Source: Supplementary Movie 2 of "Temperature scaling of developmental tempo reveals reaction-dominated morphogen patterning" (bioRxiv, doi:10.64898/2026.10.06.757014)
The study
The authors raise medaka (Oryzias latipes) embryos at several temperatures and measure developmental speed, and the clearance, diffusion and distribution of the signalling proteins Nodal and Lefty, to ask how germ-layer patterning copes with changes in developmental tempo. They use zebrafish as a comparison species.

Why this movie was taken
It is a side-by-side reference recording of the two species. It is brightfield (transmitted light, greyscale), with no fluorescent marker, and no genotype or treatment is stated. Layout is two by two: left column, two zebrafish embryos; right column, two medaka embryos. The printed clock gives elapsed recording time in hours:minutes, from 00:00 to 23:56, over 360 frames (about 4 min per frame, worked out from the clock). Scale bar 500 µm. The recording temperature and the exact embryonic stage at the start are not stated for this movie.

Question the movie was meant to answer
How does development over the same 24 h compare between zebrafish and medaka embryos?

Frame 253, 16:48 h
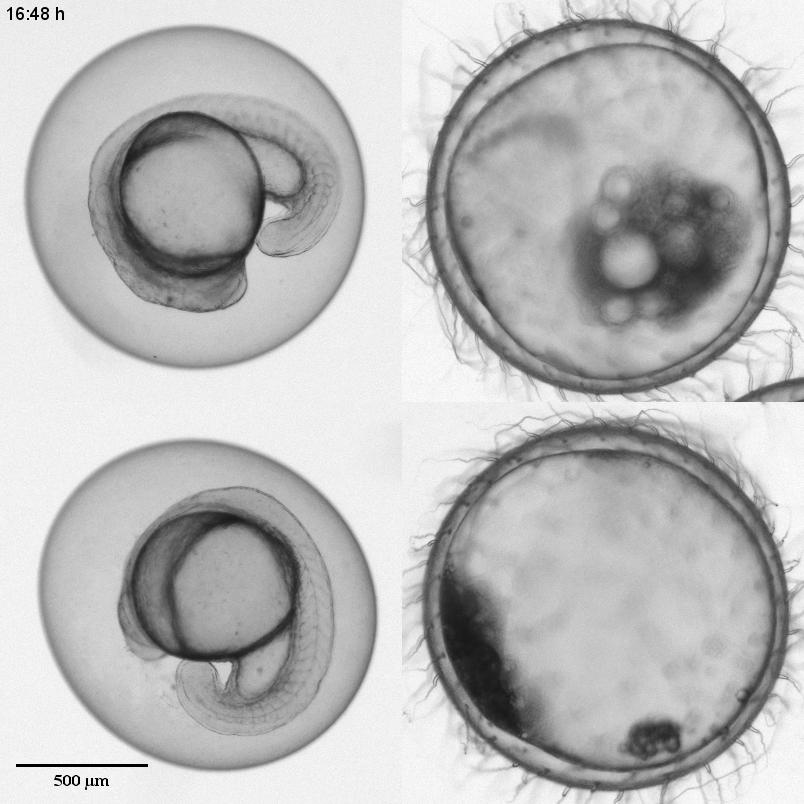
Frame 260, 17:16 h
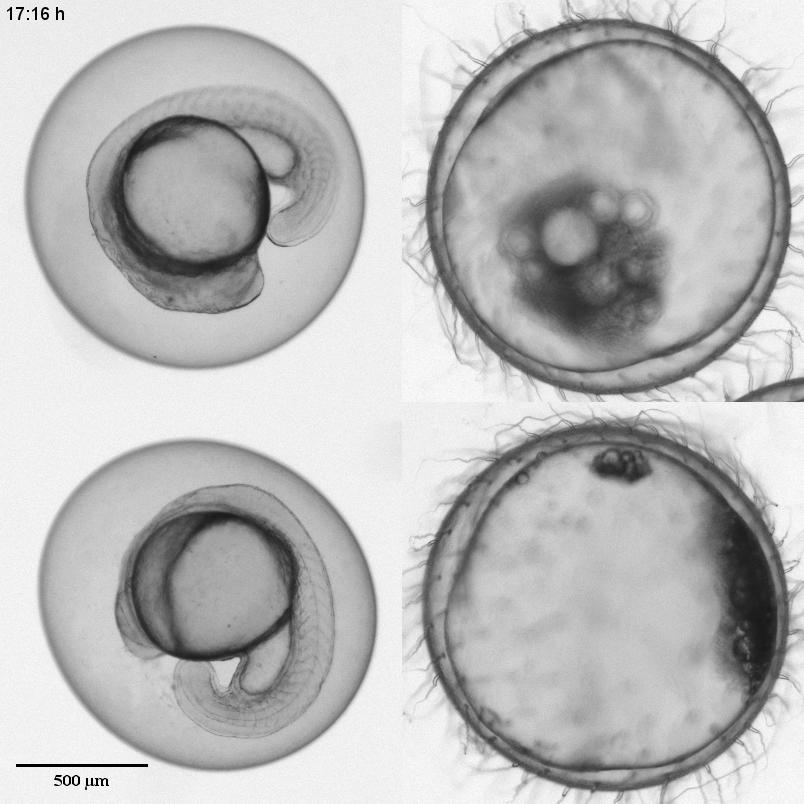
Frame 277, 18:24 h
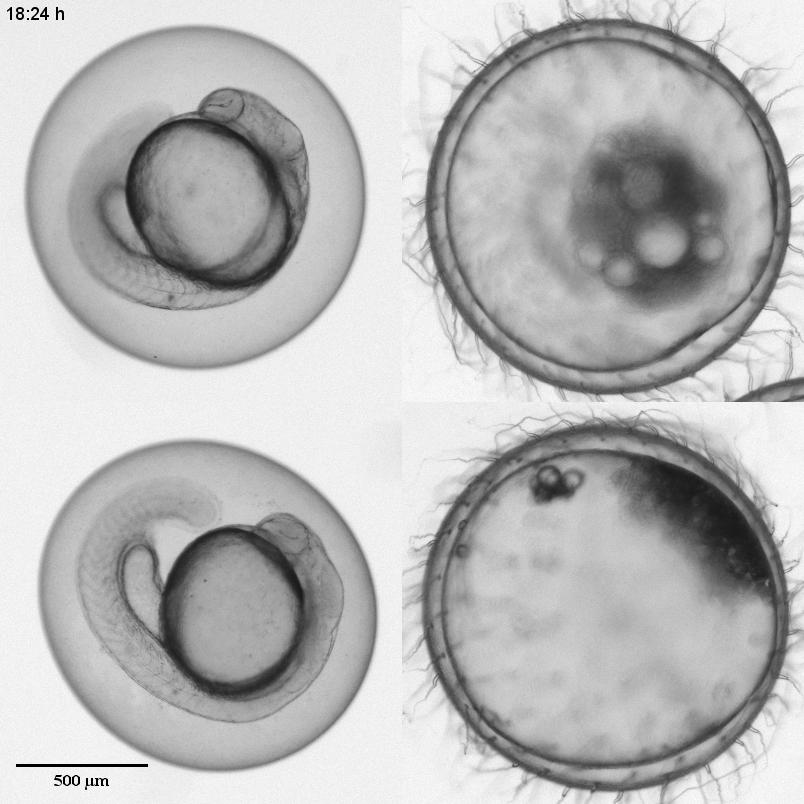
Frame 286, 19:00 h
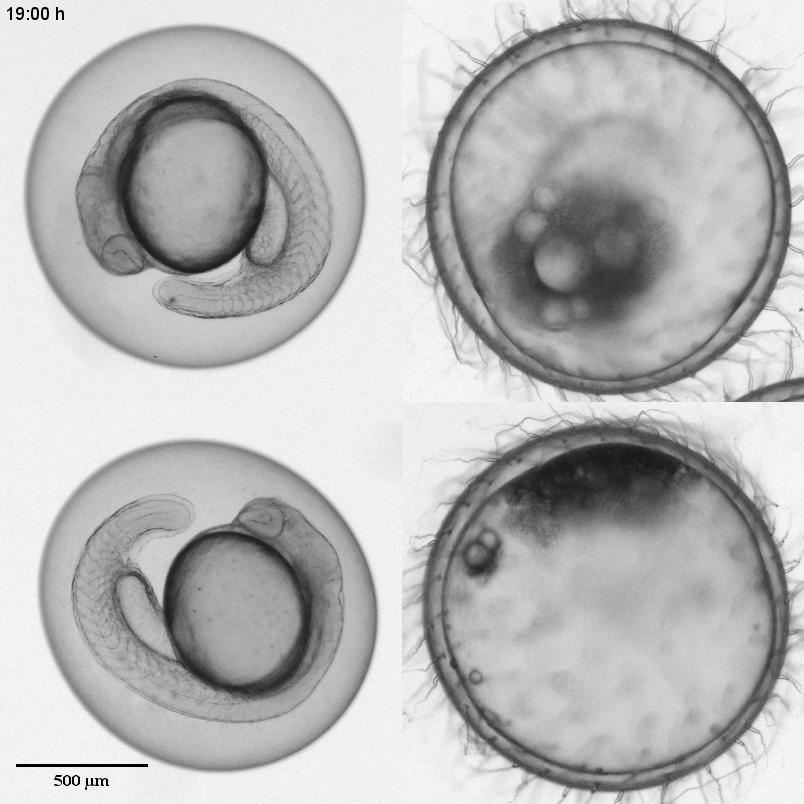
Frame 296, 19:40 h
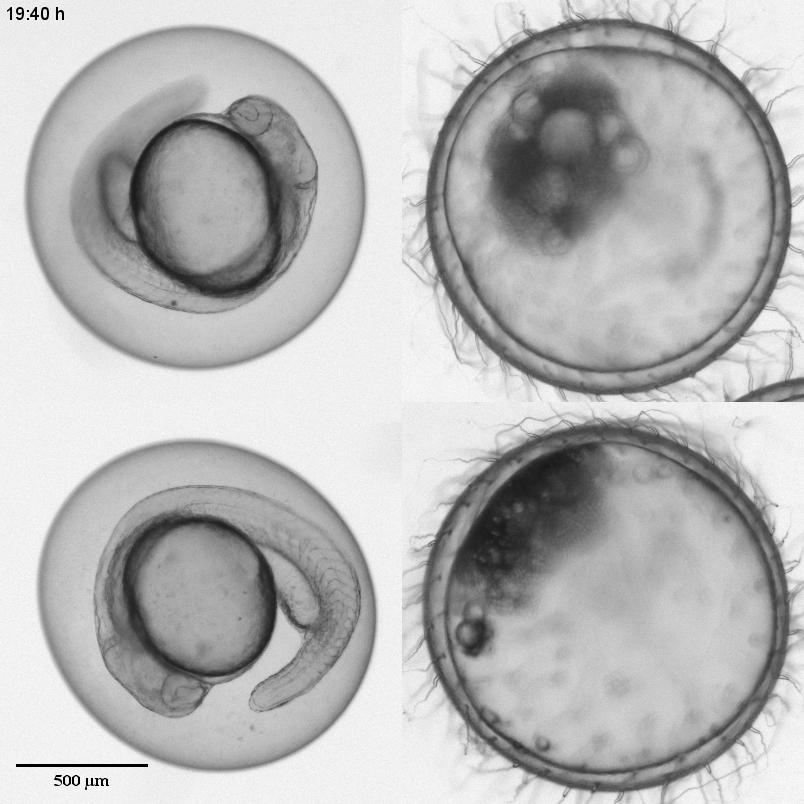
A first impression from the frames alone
After about 16:00 each medaka egg keeps turning in one sense, for roughly two turns, and the siblings turn in opposite senses. Seen: following the oil through the sampled frames, the lower egg never clearly reverses again between about 16:00 and 23:56 and accumulates a little over two turns. The upper egg accumulates nearly two turns the other way before stopping near 20:20. The chorions stay still. My earlier notes stressed intermittency and reversal, but the longer record looks directional with pauses. Known: medaka show rhythmic contraction waves in the surface layer at these stages. Inference: a wave that keeps starting at one place would roll the egg persistently, and symmetry may break once, around the 15:52-16:00 reversals, then be remembered. Opposite senses argue against a shared fluid current or a fixed handedness seen in this view, although the eggs may face opposite ways along the optical axis.

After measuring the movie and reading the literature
Medaka eggs flip early, then often roll steadily
Inside their still shells, medaka eggs start to roll at a time that depends on temperature; in 37 tracked eggs the direction was unpredictable for about three hours and steadier afterwards, although only 10 of 37 had one reversal or none.

What could not be tested comes first. No movie blocks contraction, reports calcium or samples fast enough to show a contraction wave. The cause of the rolling, and what steers it, are therefore inferred.

A medaka egg is a large yolk sphere wrapped by a thin embryo, loose inside a tough shell. Both eggs in this movie roll while their shells show 0 deg of rotation. Tracking every frame in two ways confirms the reader: from 15:48-15:52 the lower egg turns anticlockwise by 2.1-2.3 turns, and the upper egg clockwise by 1.8-2.0 turns, almost all before 20:20. The upper egg backtracks by at most 25 deg; the lower by less than 60. But both had rolled in other directions before, the upper by about 200 deg, so the window starts at a reversal chosen afterwards.

Movies 1 and 4 give more eggs. At 18-21 C, 0 of 11 roll within 24 h. At 26, 28 and 30 C all 16 roll, starting near 15-16, 12-13 and 11-13 h; at 36 C, 3 of 5 do so from 9.6-11.6 h. This fits a start at a given embryonic age, though cold could also block rolling directly. In Movie 4, 11 of 12 Nodal-inhibited eggs still roll.

Steady one-way rolling is not the rule. Of 37 rolling eggs, 30 make one run of a full turn or more, but only 10 have at most one reversal over 60 deg; 27 reverse more often, some plainly by eye. Longest runs split 19 anticlockwise to 18 clockwise. In the first three hours, sense in one window does not predict the next (15/27, 12/25); then comes an intermediate 17/25, and later 21/23 and 20/24. So direction looks labile, then steadier. Against this, the windows were chosen after seeing the data, pausing eggs drop out, no random-process null was run, first-to-last agreement was 5/11 in Movies 1-2, and the larger second run seen in Movie 4 (13/15) is missing in Movie 1 (9/18). I put a real locking of direction at 0.3.

Rhythmic contraction is the likely motor: it is known in medaka and is blocked with heptanol for imaging (PMC10188487), and the yolk outline becomes restless with rolling, though rolling alone would also do that. A single remembered symmetry break per egg is mostly contradicted.

The source text, supplement and Fig. S1, the figure cited with this movie, do not report rolling. Ten searches found no paper on rolling sense; older journal papers were out of reach. The test needed is one-second calcium imaging of many eggs from onset, with heptanol as the block.

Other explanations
1) Shared fluid current or stage motion, about 0.02: shells fixed, siblings in one dish turn opposite ways, cold dishes still. 2) Tracking or sampling artefact, about 0.03 for Movie 2: two methods agree. Synthetic turns of real low-resolution frames were recovered 32/32, an easy test with in-plane turns and mild noise only. In Movie 4, 11 of 16 rolling eggs have 1-6 steps over 90 deg, so run sizes there are approximate. 3) A slowly varying random process whose later slowing only looks like memory, about 0.4: not excluded; no null model was run. 4) Buoyant oil sets which axis turns freely: plausible, untested, cannot choose the sense. 5) Muscle twitching: judged unlikely from stage, not tested. 6) Fixed body handedness hidden by egg orientation: the body axis is not resolved at onset, so not testable; reversals within single eggs speak against it.

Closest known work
Nearest opened: PMC10188487 (medaka yap, Nat Commun 2023; keyword passages read). Methods use 3.5 mM 1-heptanol on dechorionated medaka 'to block contractile rhythmical movements'. Same: such movements are established in medaka embryos. Different: nothing on rolling, its sense, persistence or temperature. PMC6405165 (medaka immobilisation; keywords) and PMC3716799 (medaka electroporation; keywords): nothing relevant. Recalled, not read: Yamamoto, Fluck, Simon and Cooper on rhythmic contractions and stellate-layer calcium waves; these could already describe rolling. Ten searches found no paper on sense. Left as new, if those do not cover it: the counts of sense, reversals and persistence in 37 eggs.

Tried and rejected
Reversals hidden between sampled frames: none in net angle. Shell or dish drift: 0 deg. Fixed sense in view: 19 vs 18. Sense set at onset and kept: rejected, 15/27 and 12/25; a coarser test in Movies 1-2 gave 8/15 for 0-2 to 2-4 h, 10/13 and 7/8 for later pairs, but 5/11 for first against last window. Universal one-way rolling: rejected, 10 of 37. Second run always larger: rejected, Movie 1 is 9 of 18. Nodal inhibition: 11 of 12 treated eggs roll, one static throughout, so rolling persists under these doses. At 36 C one egg never rolls and one moves only 70 deg from 20 h; both excluded from the 37. Wave origin and travel: not measurable.

